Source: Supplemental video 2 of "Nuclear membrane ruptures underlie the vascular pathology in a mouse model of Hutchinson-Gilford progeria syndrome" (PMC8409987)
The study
The authors use cultured mouse aortic smooth muscle cells and progeria mice to ask how progerin, the mutant nuclear lamin made in the disease, affects the nucleus and cell survival. Immortalized cells carry doxycycline-inducible human prelamin A (control) or human progerin.

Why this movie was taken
It belongs to the live-imaging comparison of prelamin A and progerin cells. The paper cites Videos 2 and 3 together and the caption gives no genotype, so it is unsure which line this is. Green is GFP with a nuclear localization signal; its appearance in the cytoplasm is the authors' criterion for a nuclear membrane rupture. Doxycycline was added 24 h before imaging. Confocal, 20x objective, tiled field, composite of 10 z-sections 1 µm apart; one image every 10 min for 24 h (145 frames fit this). Single panel, green on black, no printed clock. Scale bar 100 µm.

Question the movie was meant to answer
Where is the nuclear-targeted GFP in each cell over time, does this change, and what becomes of the cells?

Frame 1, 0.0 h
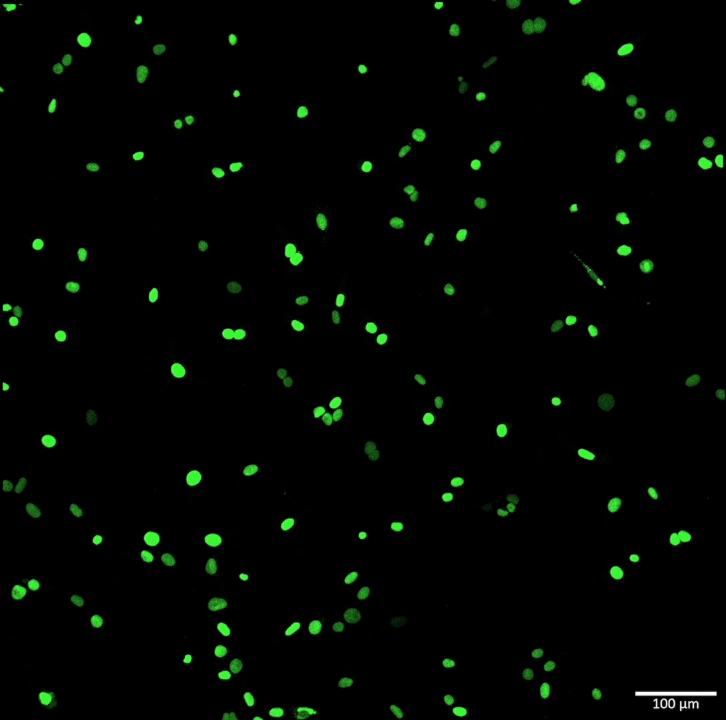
These are mouse aortic smooth muscle cells, immortalized so that they keep dividing, and 24 h into doxycycline induction of either prelamin A or progerin. Beneath each nuclear envelope lies the lamina, a lamin meshwork that helps the nucleus withstand pulling and squeezing by the cytoskeleton. Importins continually carry the NLS-GFP through the nuclear pores, so its confinement reports both a sealed envelope and working import. If the envelope tears, GFP should spill into the cytoplasm; in other cells, tears are usually resealed within minutes to hours and the GFP is re-imported. Mitosis also releases it, because the envelope disassembles, so a spill counts as rupture only if the cell is not dividing. The experiment asks whether the altered lamina lets envelopes fail, and whether those cells survive.

At this moment compartmentalization is intact almost everywhere: GFP fills smooth, oval nuclei, while the cell bodies around them stay dark. The nuclei differ greatly in brightness, probably from unequal reporter expression. Close pairs may be recent daughters, neighbours or binucleate cells. A few cells depart from this: one spindly cell carries patchy GFP along a thin process, another near the lower left has a faint halo, and one large nucleus bears a bleb. These could reflect earlier rupture or dying cells; one frame cannot decide, nor can it reveal genotype.

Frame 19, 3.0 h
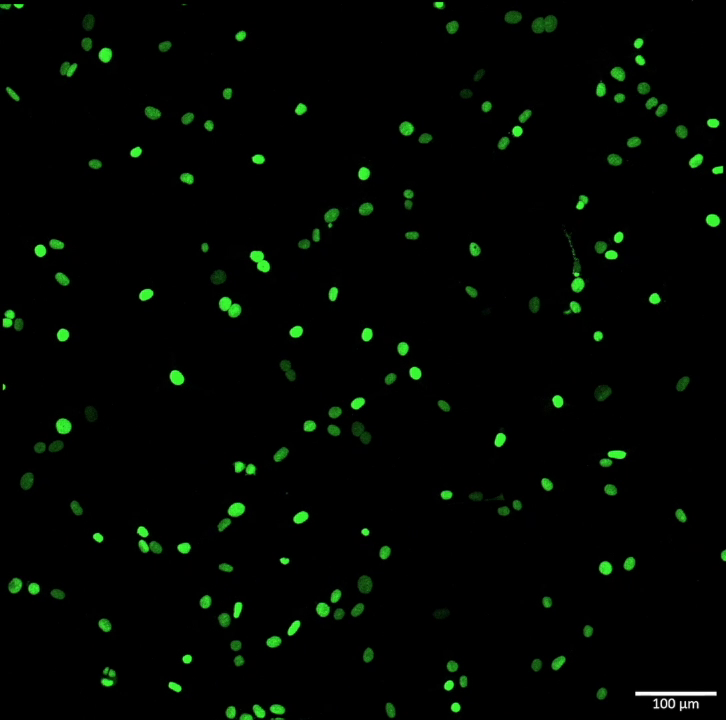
Most envelopes stay sealed over these three hours while the cells crawl and keep dividing. Nuclei shift by up to tens of micrometres, the tight group of four near the centre spreads apart, and GFP remains nuclear throughout, so migration alone is not visibly tearing most nuclei.

Below that group, one large bright nucleus gives way to two smaller, rough-edged nuclei between 2.7 and 3.0 h, and at lower left another does so between 1.0 and 1.7 h. Both are best read as mitosis: the new envelopes recapture GFP before their outlines smooth. The large blebbed nucleus behaves differently. It becomes one dim, round body at 1.3 h, holds that form for half an hour, then breaks at 2.0 h into about four bright bodies that leave at least three separate nuclei. A multipolar mitosis fits best, probably in a cell that already had extra chromosomes, which makes its bleb weaker evidence of envelope damage.

The spindly cell still carries patchy GFP along its process, which argues against a brief leak. At lower left a bright and a dim nucleus become a cluster of small bodies from about 1.5 h: abnormal division or death. No clear interphase spill is resolved yet.

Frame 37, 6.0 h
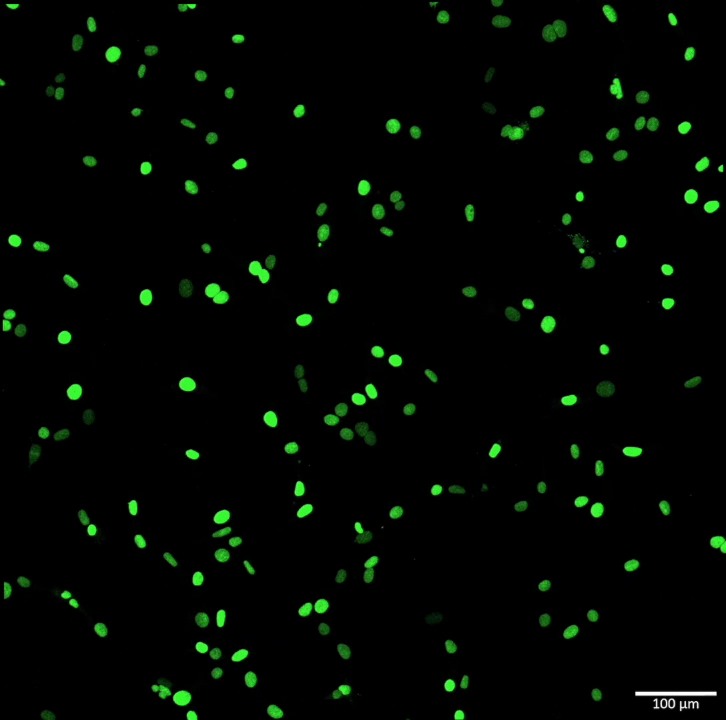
Mitosis explains most of the GFP release in this interval. At 5.0 h a cell at the lower left floods its body and a long process with GFP, and within an hour two small bright nuclei occupy its place: the envelope probably disassembled, then re-formed around each daughter's chromosomes and imported the reporter again. Similar smears near the lower centre are also followed by nuclear pairs, though lineage is less certain there. The rough-edged daughters smooth within about an hour and crawl apart, supporting the earlier reading of division.

The lower-left cluster of small bodies travels tens of micrometres as a unit, so it is more likely a living cell with a fragmented or micronucleated nucleus, perhaps after faulty division, than a corpse. The spindly cell draws in its process and becomes a granular patch, but keeps its body and a bright spot; its GFP looks trapped in granules rather than freely diffusing, so retraction is as likely as death. A new speckled patch appears beside overlapping nuclei at upper right.

One dim nucleus at the left now has faint GFP around it: early mitosis or rupture, still undecided.

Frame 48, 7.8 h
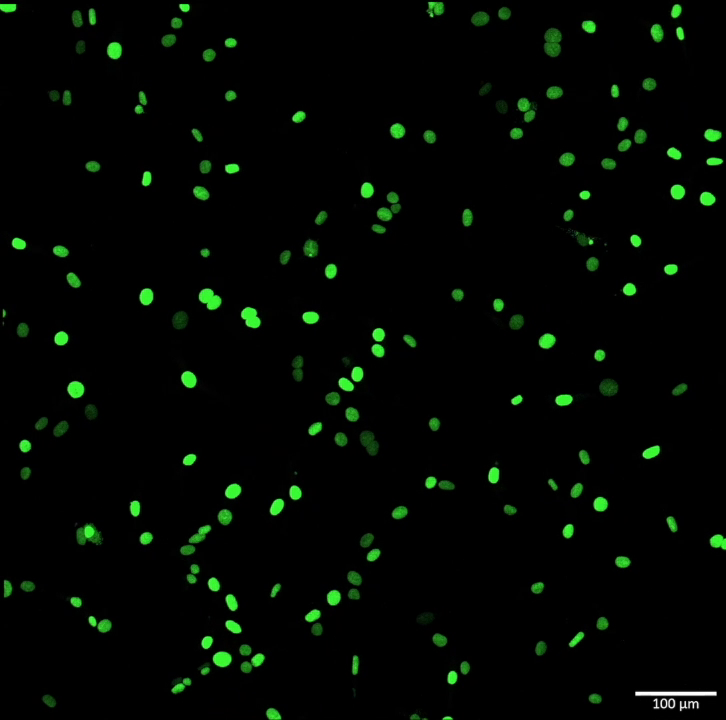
Most envelopes stay sealed, but one cell now spills GFP in a way division does not explain. At lower centre, GFP floods a spread cell and its long process at 6.7 h while the dim, oval nucleus keeps its outline; the cytoplasm clears by 7.0 h and that one nucleus remains. An interphase tear that resealed fits best. A compact bright body beside it vanishes in the same 10 min, so some of the GFP may have come from a second nucleus that burst.

At lower left, a compact bright nucleus gains a cytoplasmic halo from 6.0 h, before a dimmer neighbour moves against it. The halo is grainy by 6.7 h and still there at 7.8 h. Mitosis would have ended in two refilled daughters, so this may be a rupture in a dying cell, with GFP trapped or aggregated.

One large bright nucleus moves rapidly into the central group by 6.3 h, then between 6.5 and 6.7 h becomes a dim, mottled body that drifts off: probable detachment or lysis. The dim nucleus at the left forms two small bodies at 6.3 h that refill by 6.5 h, so it was dividing. The spindly cell's patch stretches into a process again around 7.0 h, so that cell is probably alive.

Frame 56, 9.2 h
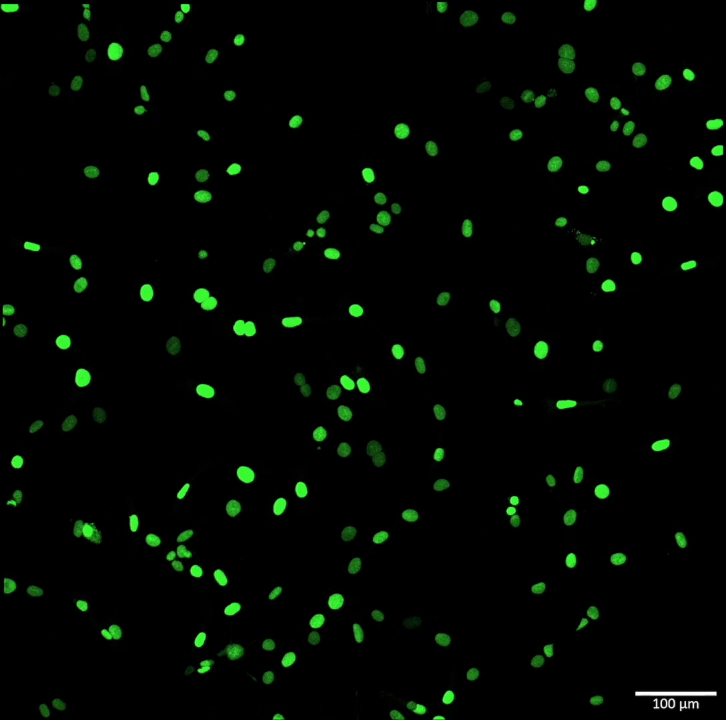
Cell division again accounts for the clearest GFP release, but the lower-left halo cell still does not fit it. At lower right, an elongated nucleus gives way at 8.0 h to a spindle-shaped, GFP-filled cell, which rounds up, and by about 8.7 h two small bodies are separating: envelope breakdown, then re-import into daughters. Left of the upper-central group, a nucleus that already had a small bright body beside it becomes mottled at 7.8 h and three-lobed at 8.0 h, then forms three nuclei plus the bright dot by 8.3 h, all still present at 9.2 h. A tripolar division of a cell carrying a micronucleus fits this better than fragmentation.

The lower-left halo has now lasted about three hours without daughters, which weakens mitosis further. Its graininess suggests trapped or aggregated GFP, perhaps in a dying cell, rather than a freely diffusing leak.

Two cells stay open. A large bright nucleus at lower centre abruptly dims and gains a faint process at 9.2 h, either entering mitosis or rupturing. At right, a process beside a bright, still-intact elongated nucleus carries faint GFP that is strongest from about 9.0 h, possibly a small interphase leak.

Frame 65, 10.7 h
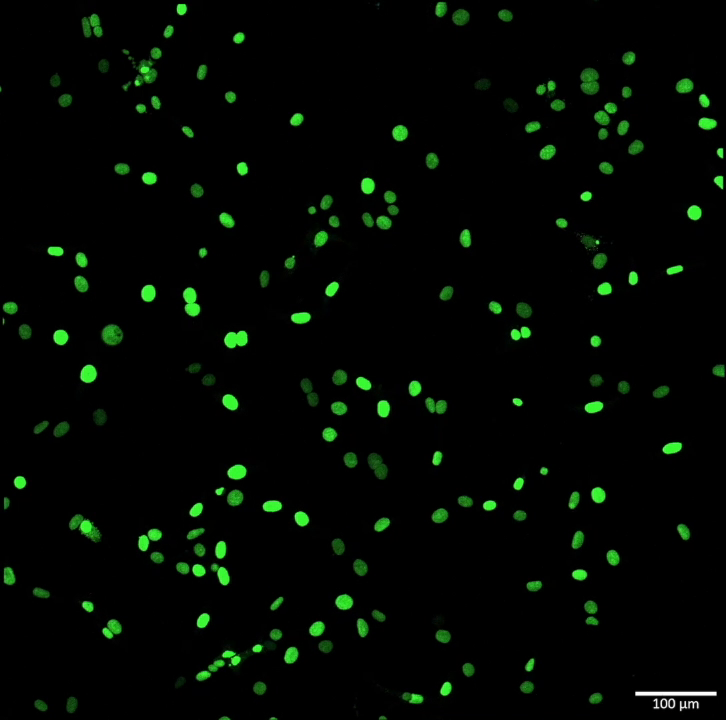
A cell left of the upper-central group gives a clear interphase rupture. At 10.5 h GFP fills its spread, angular cytoplasm while the oval nucleus keeps its outline; by 10.7 h most of it has been withdrawn and one nucleus remains. A small tear, quickly resealed, with importins recovering the reporter, fits best.

Dividing cells still give most releases. A dim, isolated nucleus left of the central group spreads its GFP through an elongated cell by 9.3 h, and two small nuclei are drawing apart by 10.0 h. Right of centre, a bright nucleus dims at 9.3 h and is replaced by a bright pair by about 10.0 h.

Two cells divide abnormally. The lower-centre cell rounds after 9.2 h, elongates at 9.8 h and becomes a row of small bright bodies, several more than its neighbours account for. At upper left, a bright nucleus dims as its cell rounds at 9.7–9.8 h, then breaks at 10.5 h into scattered bodies and specks. Rounding for half an hour or more before the break-up favours multipolar mitosis over simple leakage, though death is possible.

A large mottled, round body appears suddenly at left, perhaps a detached cell. The lower-left grainy halo persists after more than 4.5 h, so no repair is evident. At right, the process has lost its GFP while its nucleus stays bright.

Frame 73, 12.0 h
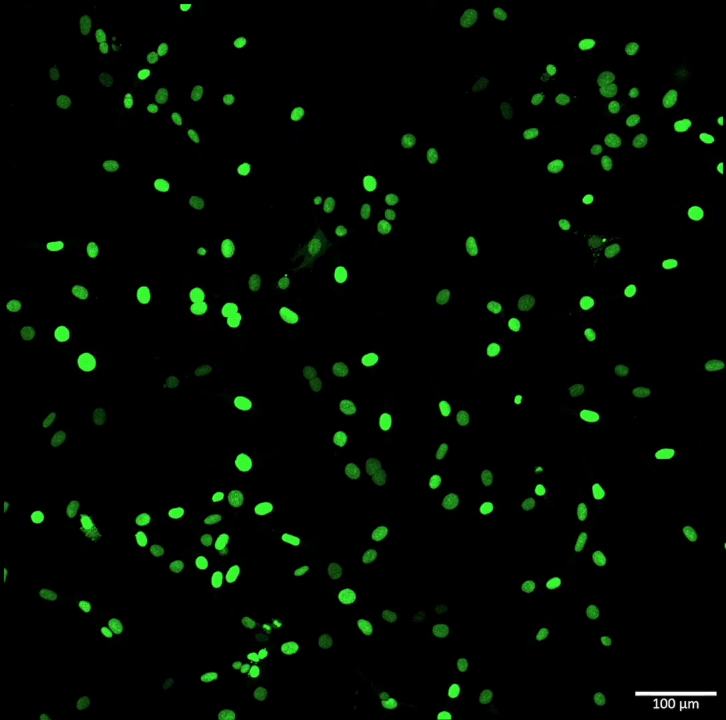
The cell left of the upper-central group tears its envelope again. Its nucleus, bearing a small bleb, stays bright and sealed until 11.8 h; at 12.0 h GFP fills the cytoplasm and the nucleus has dimmed. The cell remains flat and spread with an oval nucleus, unlike a rounding mitotic cell, and it spilled and recovered GFP the same way 90 min earlier. A persistent weak site, perhaps at the bleb, is likely, and the first tear was clearly survivable.

At lower right, GFP fills a long, narrow cell at 10.8 h around a single elongated nucleus that stays visible throughout. The cytoplasm fades step by step and is nearly clear by 11.3 h, while the nucleus brightens and no daughter appears: a second good interphase rupture, resealed.

The mottled round body travels hundreds of micrometres toward the upper centre within an hour, far too fast for crawling, which supports a detached, floating cell. At upper left the scattered bodies gather GFP and round up into two bright nuclei and several small ones, as expected of daughters and micronuclei after an abnormal division. A nucleus in the upper centre dims as its cell rounds after 11.7 h, probably entering mitosis. The lower-left halo persists at six hours.

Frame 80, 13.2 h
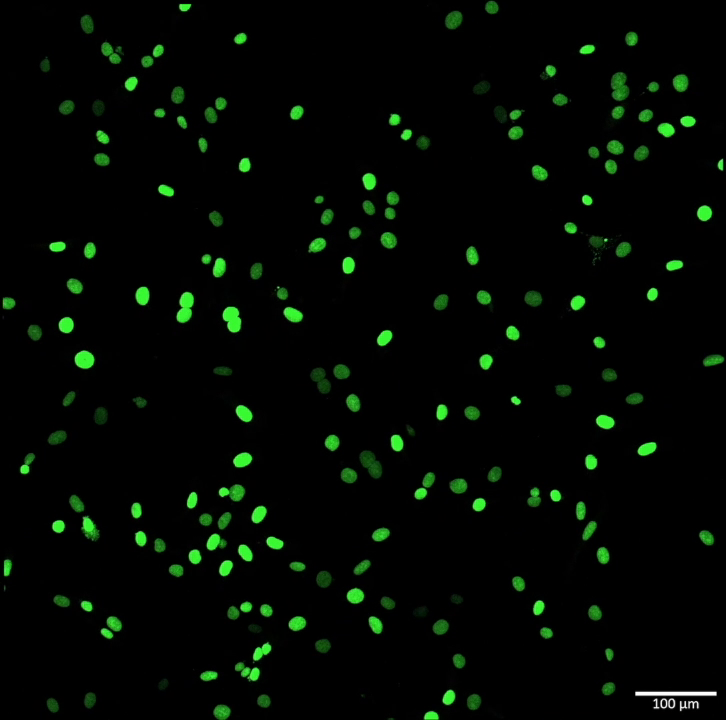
Both earlier ruptured cells show that tears are repaired, and one of them tears again. Left of the upper-central group, the cell that spilled at 12.0 h has lost about two-thirds of its cytoplasmic GFP by 12.2 h and is clear by 12.5 h, while its single nucleus brightens. No daughters appear, and the nucleus is intact with a small protrusion at 13.2 h. The envelope probably resealed quickly enough for importins to recover the reporter; in other cells, ESCRT-III helps close such tears. 

At lower right, the cell that leaked at 10.8 h floods its long process again at 12.7 h. Its nucleus had been stretched into a rod since about 12.0 h, dims as GFP escapes, and recovers most of its brightness by 13.2 h. Pulling along the elongated cell probably reopened the envelope.

Division looks different. In the upper centre, the rounded cell shows a diffuse, irregular GFP patch at 12.2 h, compact bodies by 12.3 h and two separate nuclei by 12.7 h.

A small ragged body crosses the central cells at about 100 µm per 10 min, so it is probably floating debris. The lower-left halo persists after seven hours, unlike the repaired leaks.

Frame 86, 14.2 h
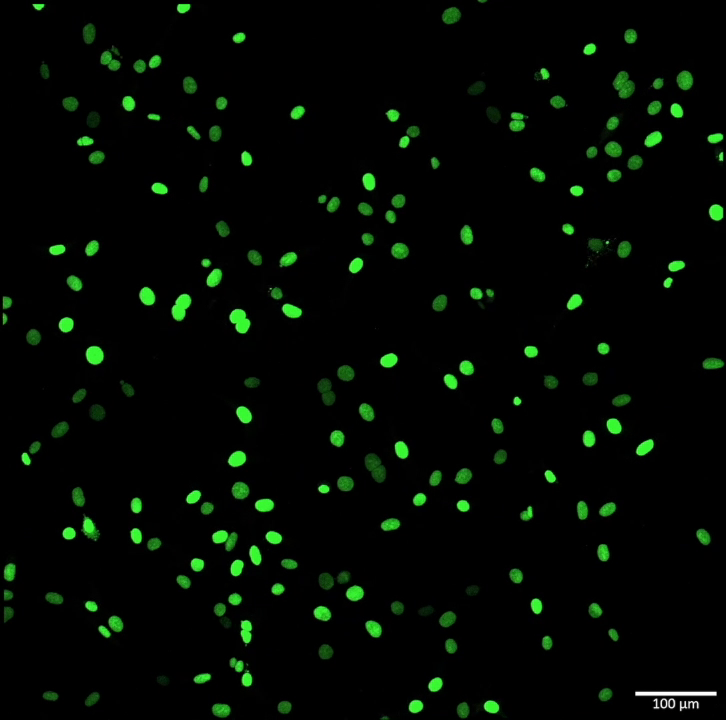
A spread cell at right gives this interval's clearest rupture. At 13.3 h GFP suddenly outlines its star-shaped cytoplasm while the bright nucleus stays in place; by 13.5 h most of the spill is gone and the same single nucleus remains. Ten minutes of visible leak in a flat cell fits a small tear, resealed quickly, and not mitosis.

Below the central group, a spindle-shaped cell instead looks mitotic. Its nucleus is compact at 13.8 h, GFP fills the whole narrow cell at 14.0 h with no nucleus distinguishable, and by 14.2 h the cell has drawn up into one small, dim, round body. Losing the nuclear outline and then rounding is what envelope breakdown at mitotic entry would produce, although the outcome is not yet seen.

Deformation alone need not cause rupture: right of centre, a migrating bright nucleus narrows around 13.7–13.8 h, then rounds again without visible spill. The earlier repaired cell left of the upper-central group still holds its GFP two hours on. A dim nucleus right of centre becomes irregular and then disappears, with small bodies beside its neighbour: probably division, unresolved. The lower-left halo persists at eight hours.

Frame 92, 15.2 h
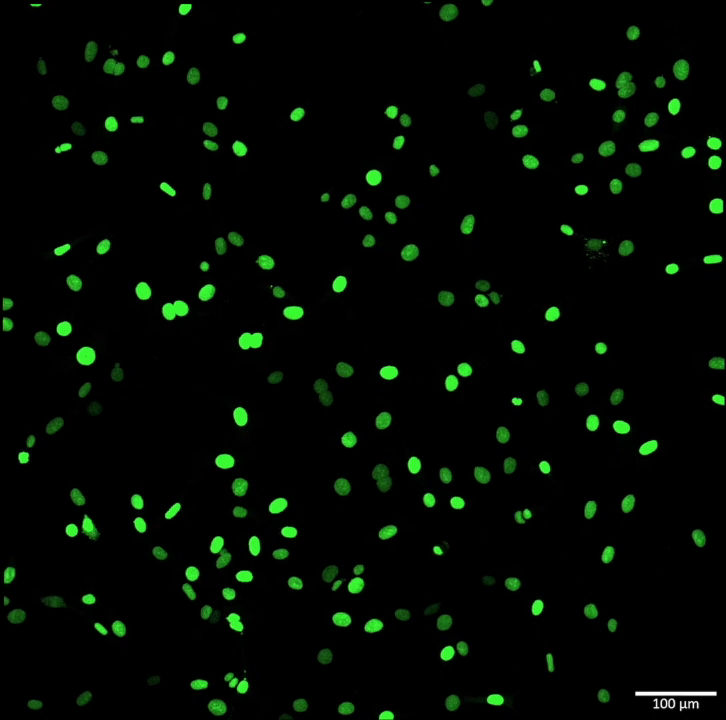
Several cells squeeze their nuclei without losing much GFP. At lower left of centre, an oval nucleus narrows to a bright rod by 14.8 h and stays so, with only a faint wisp in its process at 15.0 h; confinement along the crawling cell probably shapes it, and its envelope largely holds. Bright pairs at left and centre rotate and travel in contact, suggesting binucleate cells.

Two open cases are now divisions. Right of centre, two smooth, equally dim small nuclei flank the brighter neighbour, so the irregular bodies were probably daughters refilling. Below the central group, the cell that had rounded at 14.2 h holds two small nuclei by 14.3 h, which brighten and move apart.

In the upper-right group, GFP appears on one side of an elongated bright nucleus at 14.7 h and is gone by 14.8 h, a small, brief leak from a cell that does not divide. A compact bright nucleus travels about 150 µm in the hour, fast for a spread muscle cell, so it may be poorly attached. At lower left, GFP fills a spindle-shaped cell around a dim nucleus at 15.2 h: leak or early mitosis, still open. The older grainy halo persists at nine hours.

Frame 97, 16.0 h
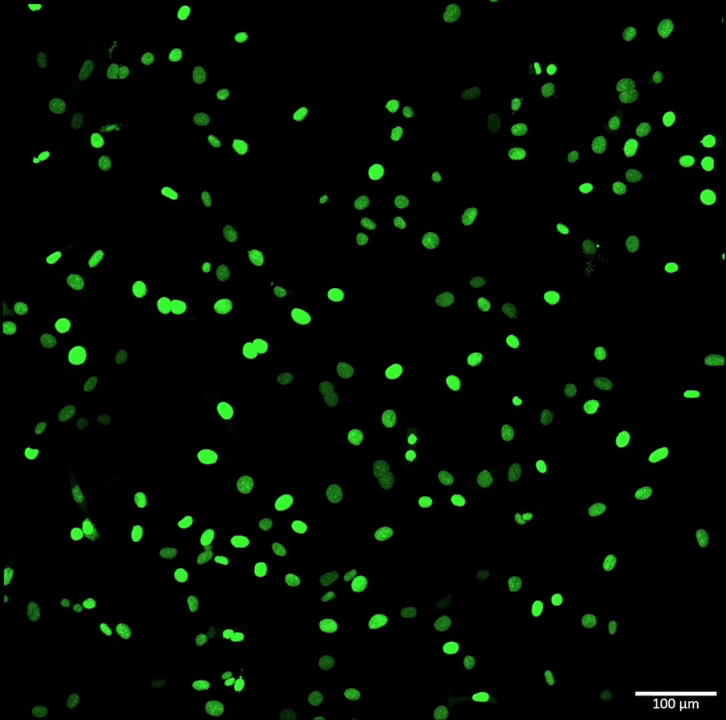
Brief interphase leaks become more frequent, alongside ordinary mitosis. In the upper-right group, the cell that leaked at 14.7 h smears GFP broadly around its elongated nucleus at 15.5 h, and a single bright nucleus is left by 15.7 h. At 15.8 h two more flat cells flood: one at left, clear again by 16.0 h, and a large one right of centre, nearly clear by 16.0 h. In both the oval nucleus never loses its outline. At lower centre, a dim, tapering nucleus fades into its long cell at 15.5 h and is refilled as one nucleus by 16.0 h, a slower recovery. None shows a second daughter, so small tears, resealed and followed by re-import, fit best.

Below the central group, a bright nucleus gives way by 15.3 h to GFP filling a tapered cell; this rounds up, two compact bodies refill by 15.8 h and draw apart by 16.0 h, a well-resolved mitosis. At lower left, two small nuclei replace the cell left open at 15.2 h, so it was dividing.

Just above the old grainy halo, now ten hours old, GFP fills a spindle cell at 16.0 h: rupture or early mitosis, undecided. At upper left, a rod-shaped nucleus becomes a grainy streak from 15.7 h, outcome open. The fast compact nucleus travels on.

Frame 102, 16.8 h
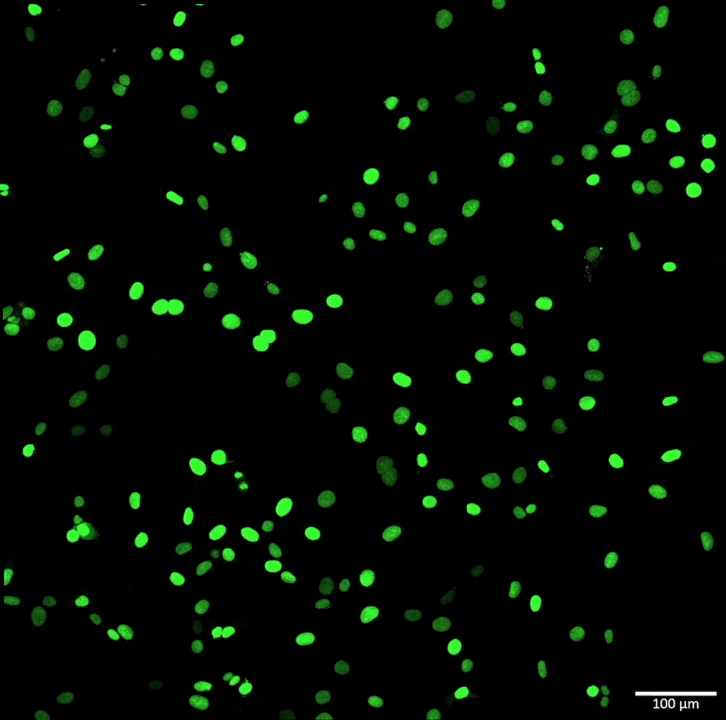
Division explains two of this interval's GFP releases. Just above the old grainy halo, the spindle cell left open at 16.0 h compacts, then holds two small nuclei by 16.5 h, so it was entering mitosis, not rupturing. At lower centre, a round nucleus shrinks, gives way to a ragged GFP patch at 16.7 h, and two compact bodies gather GFP by 16.8 h.

At upper left, the grainy streak resolves into one compact bright rod by 16.3 h, with no daughter evident; this favours a cell that leaked or was squeezed and then recovered over fragmentation or death. Nearby, a rod-shaped nucleus with a small fragment stretches at 16.2 h, GFP fills its long process at 16.3 h, and compact GFP returns at the field edge: perhaps a brief strain-induced tear.

Rapid displacement alone is tolerated: one bright nucleus left of the lower centre jumps about 60 µm in 10 min, probably as its cell's trailing or leading process recoils, without a new spill. The old halo persists near eleven hours.

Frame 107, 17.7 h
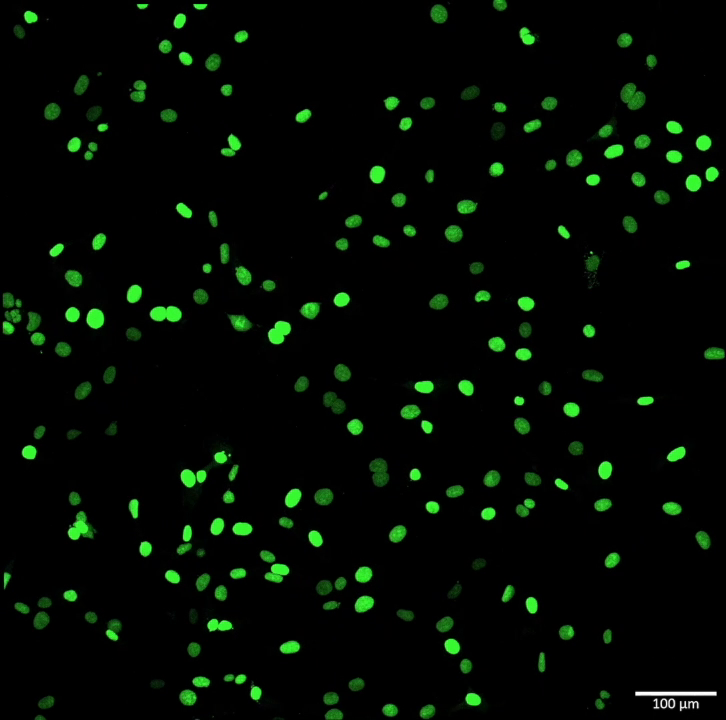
Brief envelope leaks are now the clearest pattern: three separated cells release some GFP and recover it without visible daughters. Right of the upper-central group, GFP streams from a nucleus at 17.0–17.2 h and is largely cleared by 17.3–17.5 h, leaving one nucleus with a small protrusion. At left, the cell that leaked at 15.8 h floods again at 17.5 h and is clear by 17.7 h, so its first repair did not prevent a second tear. At centre, GFP fills the processes on both sides of a bright nucleus at 17.5 h and is mostly withdrawn by 17.7 h. Small tears, quickly resealed, with importins recovering the reporter, fit best.

At lower left of centre, a bright nucleus roughens at 17.0 h and forms two compact bodies by 17.2 h, probably dividing. Unusually, cytoplasmic GFP then increases around the upper body, which keeps a bright dot, perhaps a micronucleus. Fragile new envelopes or faulty division could explain this.

Two neighbours left of centre dim and flood with GFP at 17.7 h: early mitosis or rupture, undecided. The old halo persists.

